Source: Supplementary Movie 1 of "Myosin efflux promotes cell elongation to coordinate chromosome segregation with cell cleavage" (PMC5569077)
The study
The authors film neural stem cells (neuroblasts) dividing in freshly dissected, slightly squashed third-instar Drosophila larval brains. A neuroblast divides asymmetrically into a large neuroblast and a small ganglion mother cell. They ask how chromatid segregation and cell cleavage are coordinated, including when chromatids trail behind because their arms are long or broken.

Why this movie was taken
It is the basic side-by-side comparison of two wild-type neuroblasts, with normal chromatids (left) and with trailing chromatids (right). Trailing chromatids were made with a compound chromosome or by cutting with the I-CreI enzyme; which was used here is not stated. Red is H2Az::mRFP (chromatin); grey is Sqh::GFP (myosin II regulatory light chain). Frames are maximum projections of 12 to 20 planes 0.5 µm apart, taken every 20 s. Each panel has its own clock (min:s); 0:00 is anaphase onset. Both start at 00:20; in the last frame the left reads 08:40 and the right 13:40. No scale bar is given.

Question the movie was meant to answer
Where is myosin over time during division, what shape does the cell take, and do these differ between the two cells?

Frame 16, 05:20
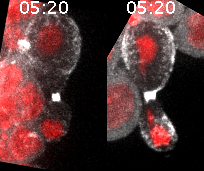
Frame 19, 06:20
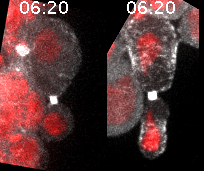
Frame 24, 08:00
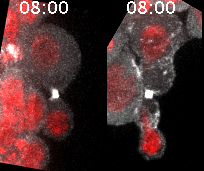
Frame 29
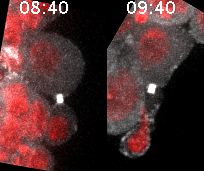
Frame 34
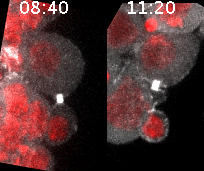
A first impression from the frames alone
Cortical myosin seems to alternate between the two ends of the small daughter, giving two squeezes instead of one. Seen: Sqh first lines the distal lobe around the chromatin and is low on the ring-side bulge (05:40 to 07:00). It then forms a waist and coats the ring-side bulge while the distal lobe rounds up (07:20 to 08:20). It strengthens again around the distal lobe and far pole (09:00 to 09:40), and a second waist forms from about 10:20 to 11:20. Each time, the Sqh-poor end is the swollen one. The earlier notes describe these steps as one moving squeeze, but the order looks like one or two cycles of a shape oscillation. Known: unbalanced polar cortices can oscillate during cytokinesis in other cells. Inference: the ring-side bulge and distal lobe may push cytoplasm back and forth, which could work an extended chromatid loose. The large daughter shows only one pass, so the repeat occurs where the arm is still out.

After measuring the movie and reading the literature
Small daughter's two squeezes are already plotted
In one dividing fly neural stem cell with lagging chromosomes, myosin on the side wall of the small daughter rises again after fading and a second waist forms, but the two ends do not take turns, and the paper's own graph already plots the repeated side pulses.

The tests that would establish an oscillation came out against it or could not be run. In the single small daughter measured, there is no coherent second distal rise and no antiphase; lobe volumes need z-stacks, and no other movie offers a wild-type cell with both trailing chromatids and myosin.

The first reader proposed that cortical myosin alternates between the ring-side lobe and the lobe around the chromatin. One handover is real: ring-side myosin falls from 142 to 43 between 04:20 and 06:20, climbs to 129 at 08:00, then fades, while the distal lobe is high from about 05:00 to 07:20 and low at 08:00. Two squeezes are also visible. At a fixed distance from the ring, lateral myosin goes 145, 74, 112 at 07:20, 09:20 and 10:20. The outline pinches, relaxes and pinches deeper, with two concavities together in frames 29-30, though there the neighbour overlaps and waist positions were set by hand.

The claimed second distal strengthening at 09:00-09:40 is at trough level; the only bump is two frames at 08:20-08:40. The lobes are uncorrelated (r = -0.03). Distal area mostly declines; the ring-side bulge does fluctuate, which favours the reader, but it is about 2 pixels.

Other movies: 0 of 4 opened show two handovers, and only Movie 5 could have; its sampled frames show one collapse. The other trailing-chromatid daughter, without a myosin marker, forms one clear waist and empties one way, with at most a hint of a second narrowing. The pbl mutant forms no waist. Movie 2 was not viewed.

The paper covers the real part. It describes lateral rings and pseudo-furrows, citing this movie. Fig. 2d plots lateral myosin peaking near 4.5, 7 and 10.3 min and polar myosin peaking once; my fixed-position trace peaks near 5.3, 7.3 and 10.3 min. This is probably the same cell, so it supports the measurement, not generality. Fig. 2a marks one continuous furrow, and repetition is not discussed in the passages read. Figs 3, 4, 5 and 7 were not viewed; Fig. 4e holds another kymograph that could test repetition.

Best account, for this one cell: successive lateral contractions during prolonged cortical myosin (about 65%). Seen are the pulses and waists. Untested are whether myosin causes them, whether other cells pulse, and whether pulsing frees the chromatid. The finding is ordinary and largely in the source paper.

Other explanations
(a) Two-lobe oscillation with cytoplasm passed back and forth (first reader), about 10%. For: one handover, a fluctuating ring-side bulge, two waists. Against: no coherent second distal rise, r about 0, distal area mostly declining, one polar peak in Fig. 2d.
(b) One continuous lateral ring sliding towards the ring, about 15%. For: the paper's unbroken row of arrowheads. Against: the fixed-position lateral signal halves (145 to 74) before rising to 112 (a sliding band could cause part of this), and two concavities coexist in frames 29-30.
(c) Rotation, neighbour overlap or focus, about 10%. For: the daughter swings after 09:00 and touches the neighbour. Against: a discrete bright band sits at the second waist for several frames, in a maximum projection.

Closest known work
Nearest paper opened: PMC5569077, the source itself. Same: this cell, lateral rings, pseudo-furrows, and repeated lateral and ring-adjacent pulses plotted in Fig. 2d; pulses of assembly and disassembly reported in Pbl-NLSmut cells. Left as new: only reading the lateral pulses as separate contractions. Not opened, search abstracts only: PMC10238489 (Pbl isoforms in neuroblasts), whose reading failed when calls ran out, and PMC5680339 (neuroblast myosin flows). From memory only, not found: Sedzinski et al. 2011, shape oscillation between whole daughters in cytokinesis.

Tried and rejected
A first contour tracer failed in most frames and was replaced. Automatic pole or waist picking failed where the neighbour merged with the outline (frames 10-12, 33 on); waists for frames 13-18 and 28-30 were set by hand and late pole values are approximate. No bleach normalisation was made: the fixed neighbour window changed from about 80 to 50 and back as that cell moved. Projected area stands in for volume. Waist-to-junction width was not used after frame 28. Error bars treat about every 4 pixels as independent. The last search and the reading of PMC10238489 did not run.

